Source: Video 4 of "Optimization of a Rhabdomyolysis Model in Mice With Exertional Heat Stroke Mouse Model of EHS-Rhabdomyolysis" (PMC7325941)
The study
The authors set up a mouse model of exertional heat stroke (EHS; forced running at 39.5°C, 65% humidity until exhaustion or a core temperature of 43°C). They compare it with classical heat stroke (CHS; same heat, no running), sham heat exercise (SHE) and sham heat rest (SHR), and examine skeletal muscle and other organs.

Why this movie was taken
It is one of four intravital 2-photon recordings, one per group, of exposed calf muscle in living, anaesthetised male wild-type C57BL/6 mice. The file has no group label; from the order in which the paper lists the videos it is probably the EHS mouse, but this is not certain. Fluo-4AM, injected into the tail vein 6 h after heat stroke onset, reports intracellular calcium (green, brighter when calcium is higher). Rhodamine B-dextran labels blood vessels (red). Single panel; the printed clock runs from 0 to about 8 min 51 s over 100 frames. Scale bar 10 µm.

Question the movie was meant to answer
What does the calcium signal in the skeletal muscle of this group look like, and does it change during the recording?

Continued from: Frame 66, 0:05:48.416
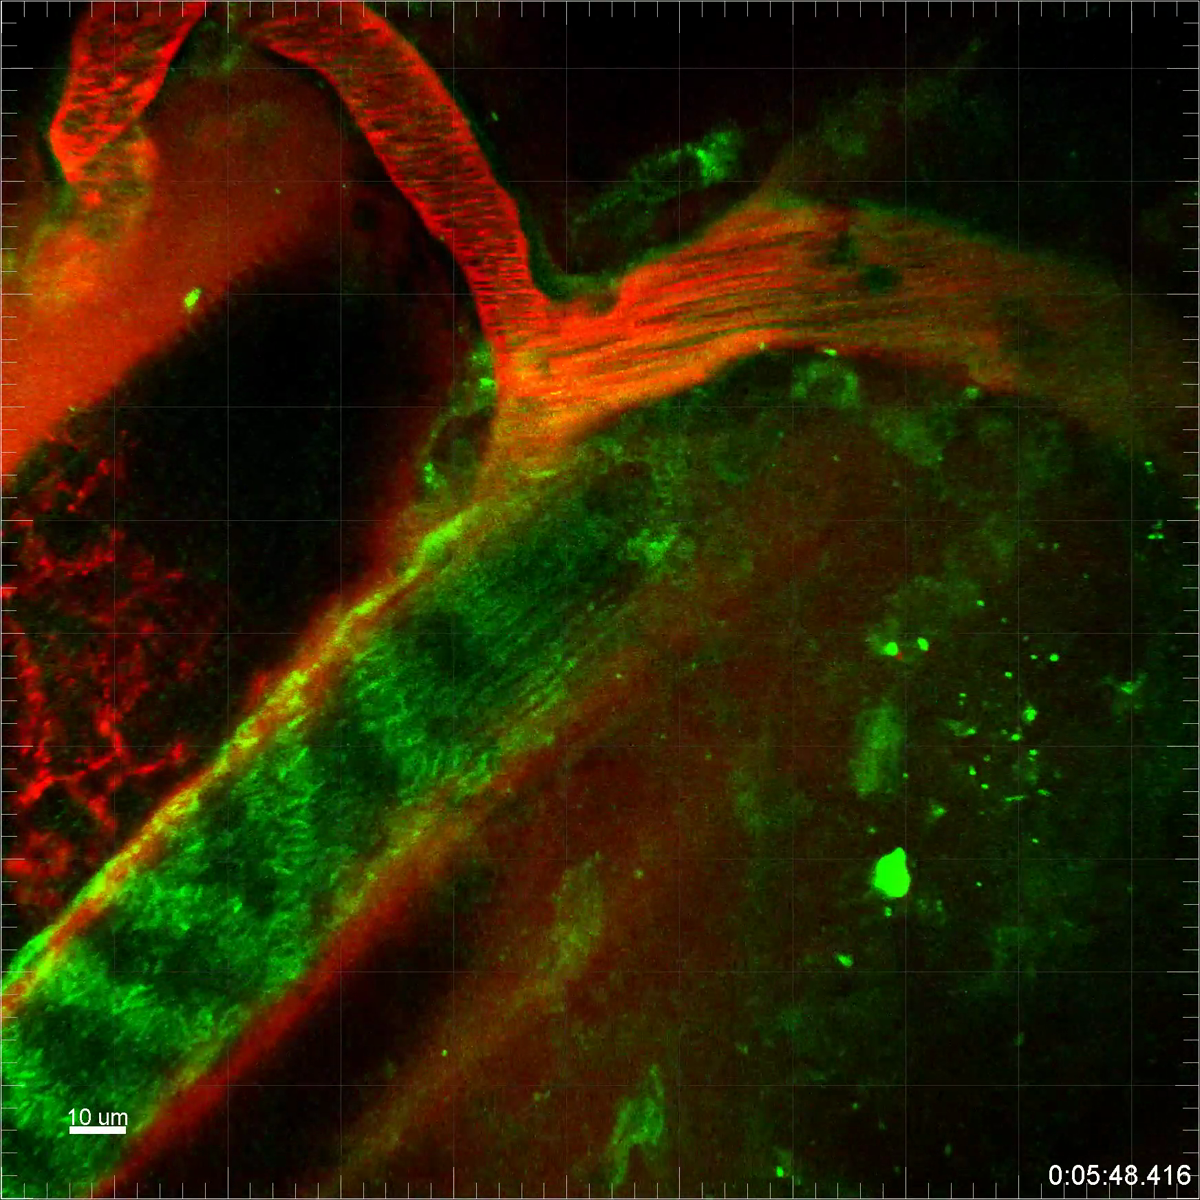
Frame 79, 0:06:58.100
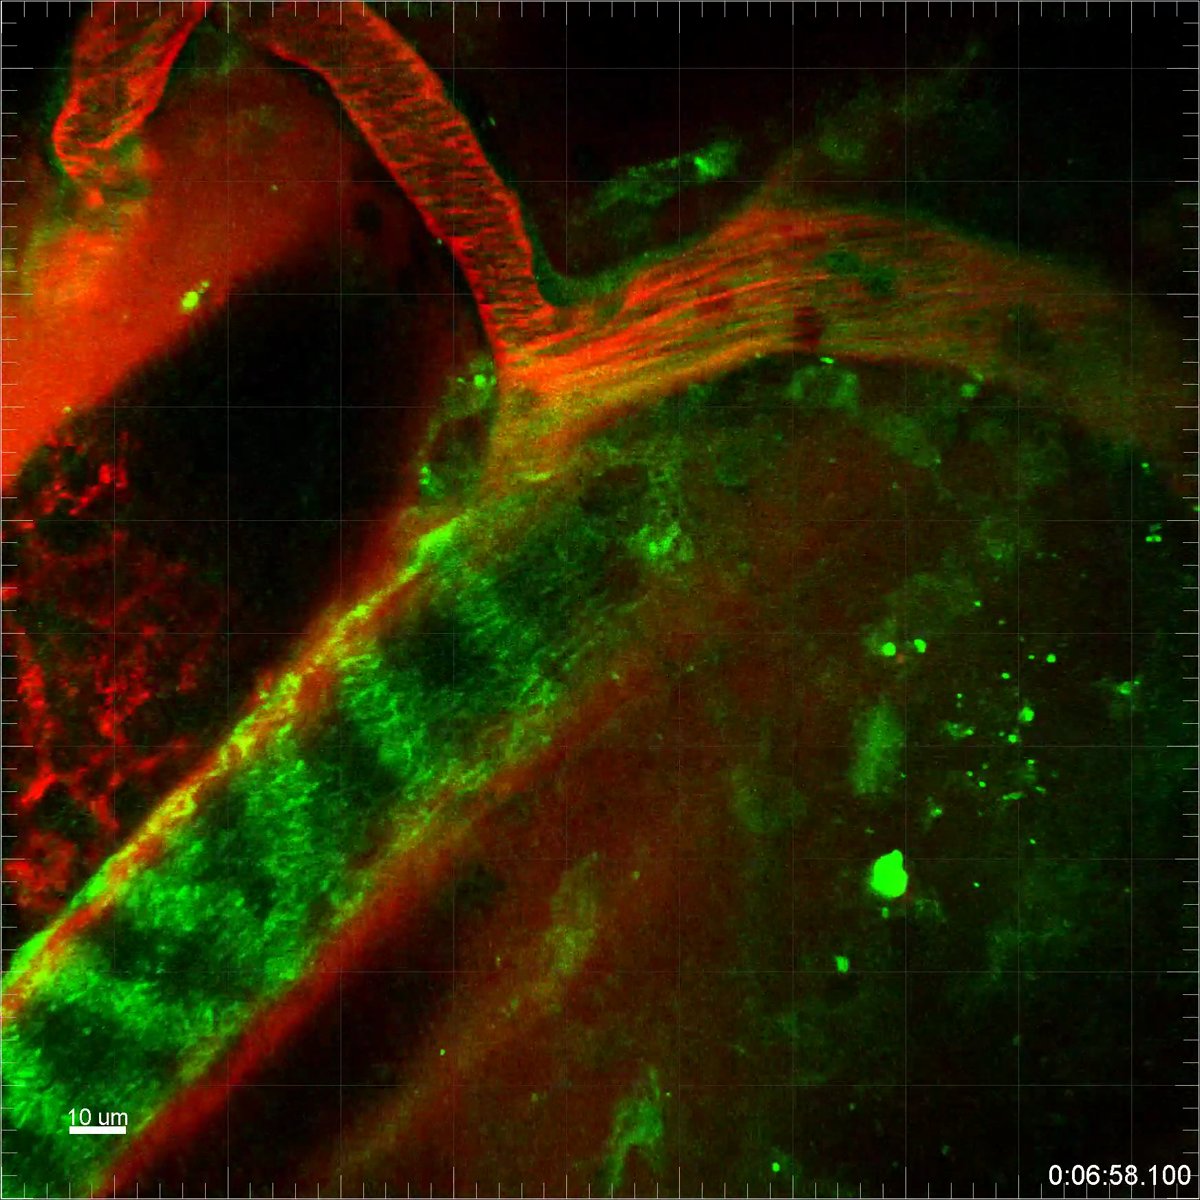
The fibre's Fluo-4 bands are strengthening in place rather than travelling as a wave. The dark patch nearer the junction deepens from about 6:00, while bright bands reach more than twice the fibre's starting level and dark gaps stay close to it, so the fibre's average signal is still rising. The bands lie very roughly every 25 µm, most of them oblique. Alternating zones of contracted and stretched sarcomeres, or a slack fibre buckling through the focal plane, could hold them in place; sustained local calcium differences remain possible. Neighbouring muscle keeps a steady Fluo-4 signal, so a gain change cannot explain the pattern.

In the wide vessel, two faintly Fluo-4-positive bodies left from the clump hold nearly the same place, which fits firm leukocyte adhesion. At 6:09 a Fluo-4-bright streak runs along the fibre-side wall, probably a dye-loaded blood cell in flow. At 6:58 a body that excludes dextran and lacks Fluo-4 appears near that wall, perhaps an unloaded leukocyte.

Dextran in the strip beside the narrow branch reaches about 2.7 times its starting level, while the imaged fibre's interior stays nearly dextran-free. Its sarcolemma therefore still appears largely intact to dextran.

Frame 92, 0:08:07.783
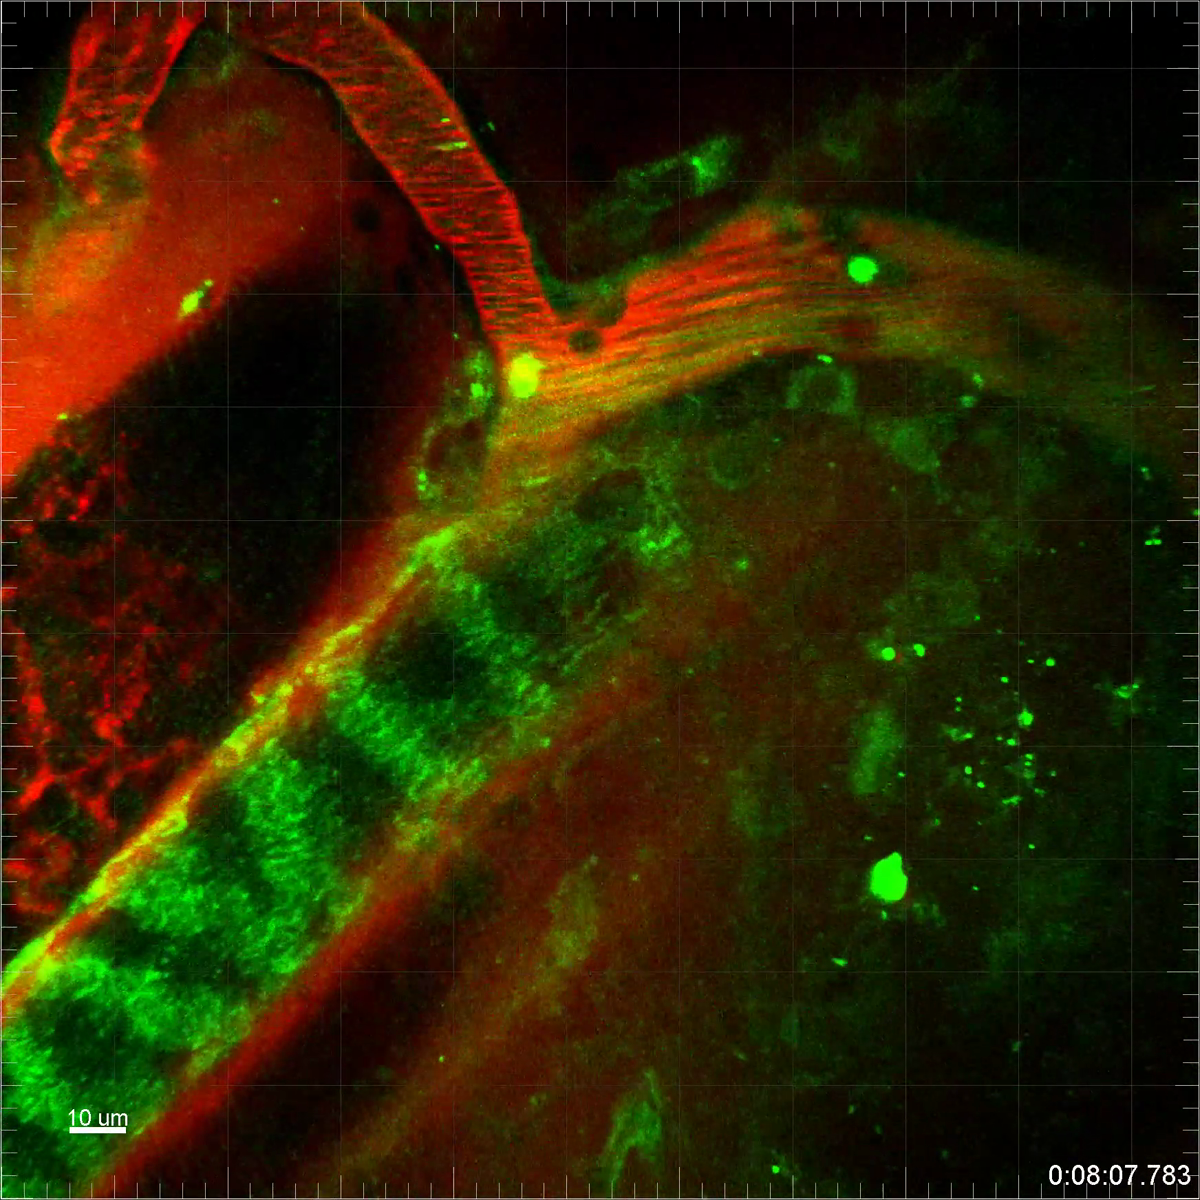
Brightly Fluo-4-positive blood cells are now being caught on the vessel wall, probably dye-loaded leukocytes. One, about 5–6 µm across, appears at 7:30 in the wide segment, stays put until 7:46, shifts about 17 µm away from the junction by 7:57, then nearly stops beside the site of the old clump. If it is one cell, this is stop-and-go rolling. A second is at the junction by 7:41 and is still there at 8:07, so it has adhered. Leukocyte calcium is known to rise with chemokine or integrin signalling, but both cells are already bright when first seen, so heavy dye loading is equally possible. The Fluo-4-dark body near the fibre-side wall has stayed since 6:58, so it too is arrested. By 8:02 a dextran-excluding body also sits beside the corner, while streaked red cells show continued perfusion.

The fibre has not settled: its bright bands and average Fluo-4 still rise, though more slowly, while the dark gaps do not. Dextran in the strip beside the narrow branch levels off near 2.7 times its starting level. The Fluo-4 body at that strip's border keeps growing and now trails a thin extension.

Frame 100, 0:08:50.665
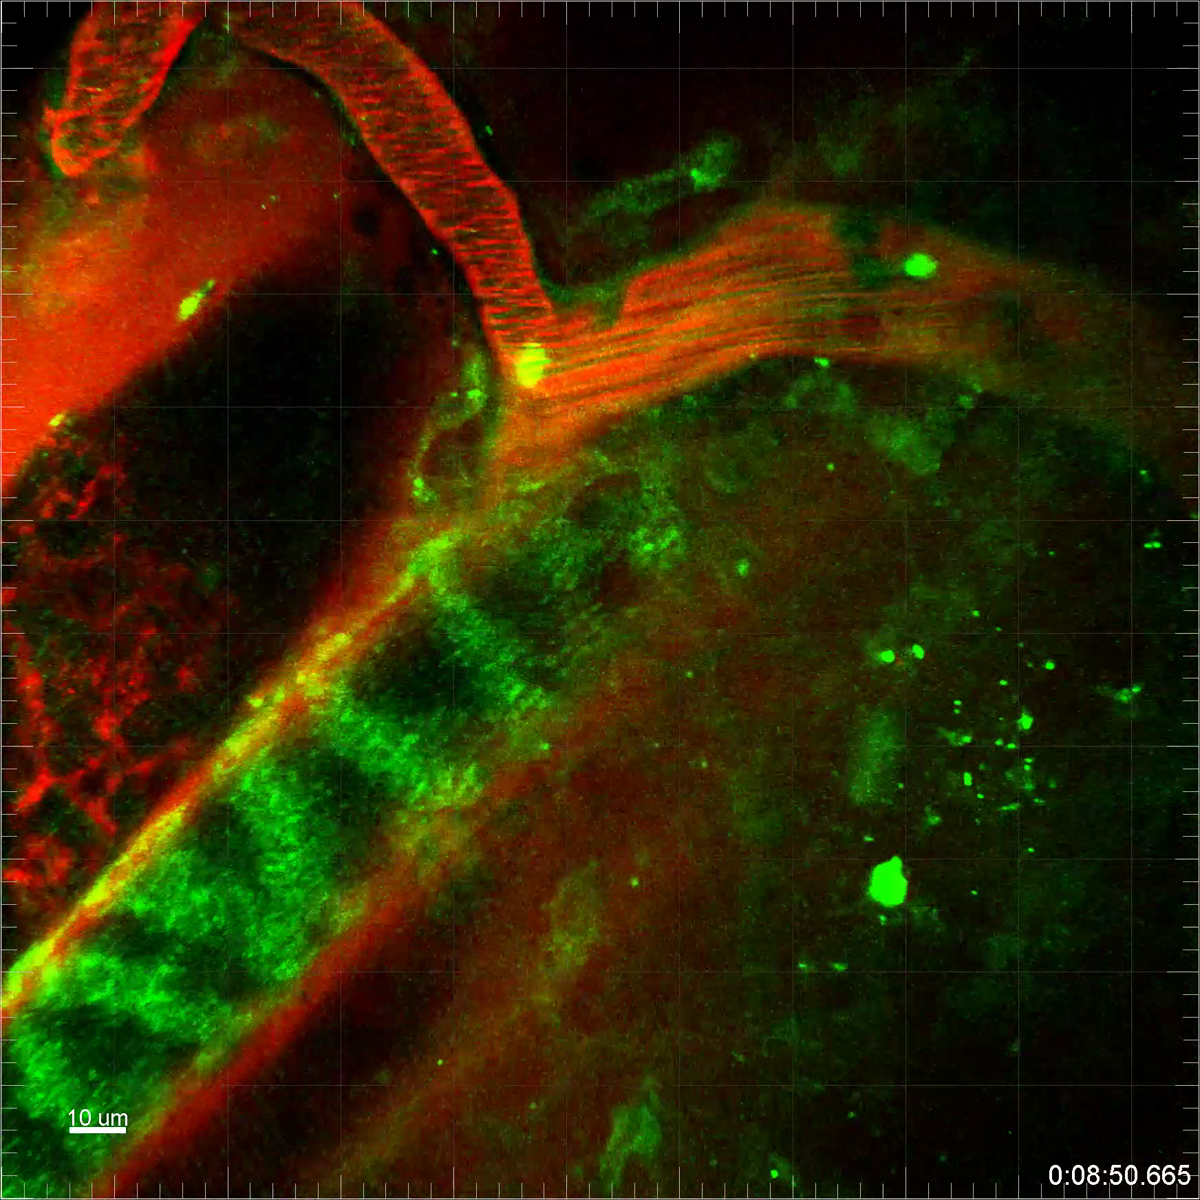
Leukocytes keep rolling along this vessel and collecting at the same stretch of wall. The dextran-excluding cell beside the corner at 8:07 can be followed to 8:34, travelling about 37 µm along the wall facing away from the fibre at roughly 1.4 µm/s. It is then lost near an enlarging, faintly Fluo-4-positive group at the old clump site, which it may have joined. The brighter cell there creeps about 10 µm further, mostly between 8:23 and 8:34, when a second Fluo-4-bright cell passes beside it. The junction cell and the Fluo-4-dark body near the fibre-side wall stay attached. Selectin-mediated rolling and integrin-mediated arrest probably underlie this, although surgical exposure alone can induce it.

The fibre is still changing. Its average Fluo-4 is now about twice the starting level, and the outermost clear bands have moved about 7 µm closer together since about 5:11, more than nearby landmarks drift. This suggests shortening, hence contraction or buckling, with calcium overload possible but not proved.

Leaked dextran in the strip beside the narrow branch reaches about 2.9 times its first level, and the Fluo-4 body at its border has grown into an elongated shape, possibly a cell or debris accumulating calcium or dye.

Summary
Resting muscle fibres keep cytosolic calcium low by balancing RyR1 release against SERCA uptake, and perfused microvessels supply the ATP this needs. At 0:00 the fibre had ordered striations about 2.9 µm apart and a modest, even Fluo-4 signal. From about 1:25 a disturbance entered at the end far from the vessel junction and advanced some 100 µm by 4:17, averaging about 0.5 µm/s. Behind it striations were lost and Fluo-4 split into bands roughly 25 µm apart, which kept brightening to the end while the outer ones moved closer together. No fast wave was seen, although scans about 5 s apart could miss a twitch.

Dextran built up outside the vessels throughout. A tissue strip beside the narrow branch rose about 2.9-fold, with the meshwork and fibre border, while the lumen rose only about 15%. Plasma leakage is the likeliest cause.

In the vessel, rounded cells, probably leukocytes, rolled at about 1.4–3 µm/s and paused on the wall. A clump formed by 3:29 and loosened by 4:39–5:48. Bright Fluo-4-positive cells arrested from 7:30, and a group had gathered again by 8:50. Reversible adhesion explains this better than a consolidating thrombus.

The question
The movie answers it partly. Fibre Fluo-4 does change: its average about doubles by 8:50, bright bands rise about 2.6-fold and dark gaps end near the starting level. Neighbouring muscle stays steady, so gain does not explain it. The compact bright body saturates the display and cannot serve as a reference.

A slow calcium rise with contraction is plausible. The fibre also shortens or buckles, so movement through focus may shape the pattern, and Fluo-4 is uncalibrated here. The paper's other three recordings show neither comparable banding nor comparable dextran build-up over similar or longer times. They show other vessels, their group labels are also uncertain, and each is one field, so attribution to exertional heat stroke remains tentative.

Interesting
1. A slow front leaves standing bands in the fibre. It could be spreading calcium overload with alternating contracted and stretched sarcomeres, or passive buckling. I am confident of the front and bands, not the cause; scanning damage is also possible. Z-stacks with a calcium-insensitive dye, varied laser power, and RyR1 or myosin inhibition would separate these.

2. Plasma dextran leaks while leukocytes roll and arrest nearby. In mouse quadriceps, rolling and adherent leukocytes increase from 3 h after exhaustive running (PMC4010495), and in inflamed cremaster venules dextran leaks locally where neutrophils gather (PMC5976979). I am fairly confident of leakage and adhesion, less of cell type or cause, since surgery can also activate endothelium. Ly6G labelling, P-selectin blockade, two dextran sizes and matched SHR recordings would test it.

3. The imaged fibre's interior stays nearly dextran-free while its border fills, so its sarcolemma seems largely intact to dextran despite the Fluo-4 change. The bright strip is probably interstitial, but its fibre-like orientation leaves open a second fibre with a leaky membrane. A Fluo-4 body at its border grows from a punctum at about 1:45 to an elongated shape by 8:50; it may be a dying cell or debris. Membrane and nuclear dyes would decide.

